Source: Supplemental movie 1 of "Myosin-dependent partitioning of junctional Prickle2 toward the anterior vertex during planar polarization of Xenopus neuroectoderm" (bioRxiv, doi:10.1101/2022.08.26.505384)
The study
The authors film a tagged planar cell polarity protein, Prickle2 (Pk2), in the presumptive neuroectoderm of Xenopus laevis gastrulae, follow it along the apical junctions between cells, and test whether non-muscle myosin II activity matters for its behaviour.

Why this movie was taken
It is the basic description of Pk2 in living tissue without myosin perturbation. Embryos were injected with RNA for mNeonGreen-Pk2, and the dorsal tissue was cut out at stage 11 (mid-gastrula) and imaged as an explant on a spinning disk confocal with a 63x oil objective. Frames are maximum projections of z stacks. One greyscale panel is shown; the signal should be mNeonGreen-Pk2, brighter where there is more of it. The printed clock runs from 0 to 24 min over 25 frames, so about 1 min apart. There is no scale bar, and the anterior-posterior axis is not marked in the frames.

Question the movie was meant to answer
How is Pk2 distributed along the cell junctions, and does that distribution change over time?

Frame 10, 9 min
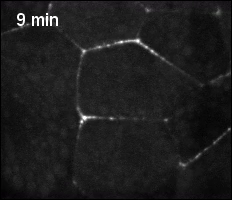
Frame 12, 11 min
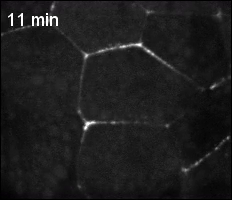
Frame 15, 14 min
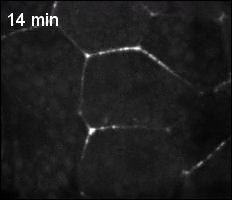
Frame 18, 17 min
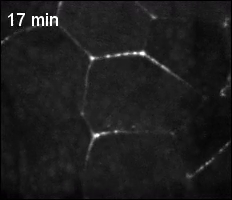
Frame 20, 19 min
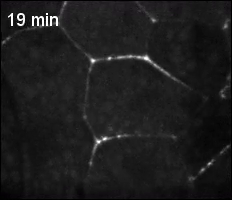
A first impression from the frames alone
The bend may be a hidden vertex, making the growing short segment a new contact from a neighbour exchange. Seen: the punctum separates from the bright vertex cluster at about 7-9 min. From about 10 min it sits on a sharp kink that I estimate by eye at 35-40 degrees and that persists to 24 min. The segment from the upper-left vertex to the kink stays as long as the whole junction was at 0 min. The kink-to-vertex segment grows from nothing to more than half that length. Inference: a two-cell junction under tension should straighten unless something pulls sideways at the bend. A lasting kink with a vertex-like Pk2 dot would be explained by a third, Pk2-poor junction running left from the bend. The bright, multi-lobed vertex at 0 min would then be a four-cell vertex resolving into two, so the notes' lack of a clear neighbour exchange may reflect the missing membrane marker. Alternatives are one cell pair with a local adhesion or cortical anchor, or a Pk2 scar left at the old vertex position.

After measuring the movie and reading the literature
Bent frog cell junction may hide a vertex
In the one junction of one movie where it was seen, a lasting bend marked by a Prickle2 dot is real, but without a membrane marker the movie cannot show whether a hidden third cell contact meets it there.

The tests that would decide this, a membrane or tricellular marker and single z slices, are not available, and a direct search for a third junction at the bend found none above background. The hidden vertex is therefore unproven.

What is seen, in one junction of one movie, is sound. At 0 min the central cell's left edge is a 58 px junction ending at a bright, multi-lobed vertex. At 9 min a Pk2 punctum separates from that cluster. The arm above it stays 56-59 px in 15 of 15 later frames, while the arm below grows from 4 to 30 px by 20 min. The edge bends where the punctum sits and does not straighten. The angle depends on the method: 36-46 degrees by chords, 29-37 by rays, 20-32 by a local path, which also finds 22-28 degrees near the vertex before separation and, at 24 min, puts the sharpest point about 9 px below the dot. The edge below the bright vertex does not shorten up to 13 min; later it leaves the view.

The case for a hidden vertex rests on faint signal. Averaging in the left cell's frame shows a thin line inside what looks like one cell. Fitted on frames 14-19, it is again strong in frames 20-25, above the 95th percentile of 113 null lines but below their maximum, and it was noticed in those same frames. Cytoplasm is darker beneath it, and a brightness step continues to about 5 px below the dot, ranking 13th, 5th and 9th of 244 overlapping lines. Against this, the last 30 px have no bright line, the line's straight path misses the dot, and granules show no slip across it. A fibre, fold or deeper cell could look the same. A known dim junction also fades to background late in the movie, so the negative search does not settle it either.

I put a hidden vertex at about 45%, the authors' model of junction growth beside the posterior vertex at 35%, and vertex sliding with an anchor at 15%. Growth here is faster than the paper's 95th-percentile mark, but one selected junction is weak evidence. Cause and mechanism are untested.

The dot is visible but unmarked in Fig 1C' at 13 min. Butler and Wallingford already showed Pk2 depleted on growing contacts during neighbour exchange in the frog neural plate, so even the favoured reading is a new case of a known kind; only the lasting dot on a bend would be new. The other movie could not test it.

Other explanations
(a) A single two-cell junction growing near its posterior vertex, with P a punctum in old junction matrix (about 35%). For: the paper's own model; P nearly fixed in the left-cell frame (y 117 to 114 px, though x moves 86 to 80); smooth granule strain. Against: it does not by itself give a lasting corner. P-V growth (about 13 nm/s for f12-21 on my scale) is above the ~7 nm/s 95th-percentile mark I read from Fig 2E, but this is one selected junction over a different time span, so it is weak.
(b) V sliding along the left cell with a local anchor at P (about 15%). For: V moves 29 px while nearby granules move about 13 px in f12-25 (V biased late, granules deeper); fly vertices slide. Against: the posterior edge does not shorten to f14. Untested afterwards.
(c) The faint line is a fibre, fold, dark patch or deeper cell in the projection. Not excluded; parallel streaks appear in some averages. This would remove the only image evidence for a third junction.
(d) The kink itself is an artefact (<5%): it is tracked over 15 frames and visible in Fig 1C'.

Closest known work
PMC6115189 (opened in passages), Butler and Wallingford 2018: nearest. In Xenopus neural plate, Pk2 is enriched at shrinking and depleted from growing junctions during neighbour exchange; new contacts elongate along AP, and intensity changes precisely at tricellular junctions. Same: protein, related tissue, a dim AP-oriented growing segment. Differs: they had a membrane marker and a later stage. Left as new: only the lasting Pk2 dot on a bend, in one junction, with its vertex status unproven.
PMC6037471 (opened in passages), Vanderleest 2018: fly vertices slide with total length conserved. Differs: here the posterior edge does not shorten to f14.
PMC6894751 (search result only, not opened): Sidekick at fly tricellular vertices.
Source preprint (opened in passages): posterior segment growth beside Pk2 puncta.

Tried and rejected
Direct ray search left of P: 4.9, within the interior null and explained by a granule. Sensitivity control: the upper-right vertex's dim junction gives 10.6 early and 7.8 late, but the right vertex's downward junction falls from 7.3 early to 3.4 late, so a real junction can drop below detection; the negative is weak, not a refutation.
Dark-seam search: dark halo along much of the junction, not specific.
Granule slip plane: none found; granules probably lie below the junction level, so weak.
Early-frame line search (f1-8): ridge 2.6-4.6, with best fits often at the image edge; uninformative.
Growth rate against Fig 2E: one selected junction, so kept only as weak support.

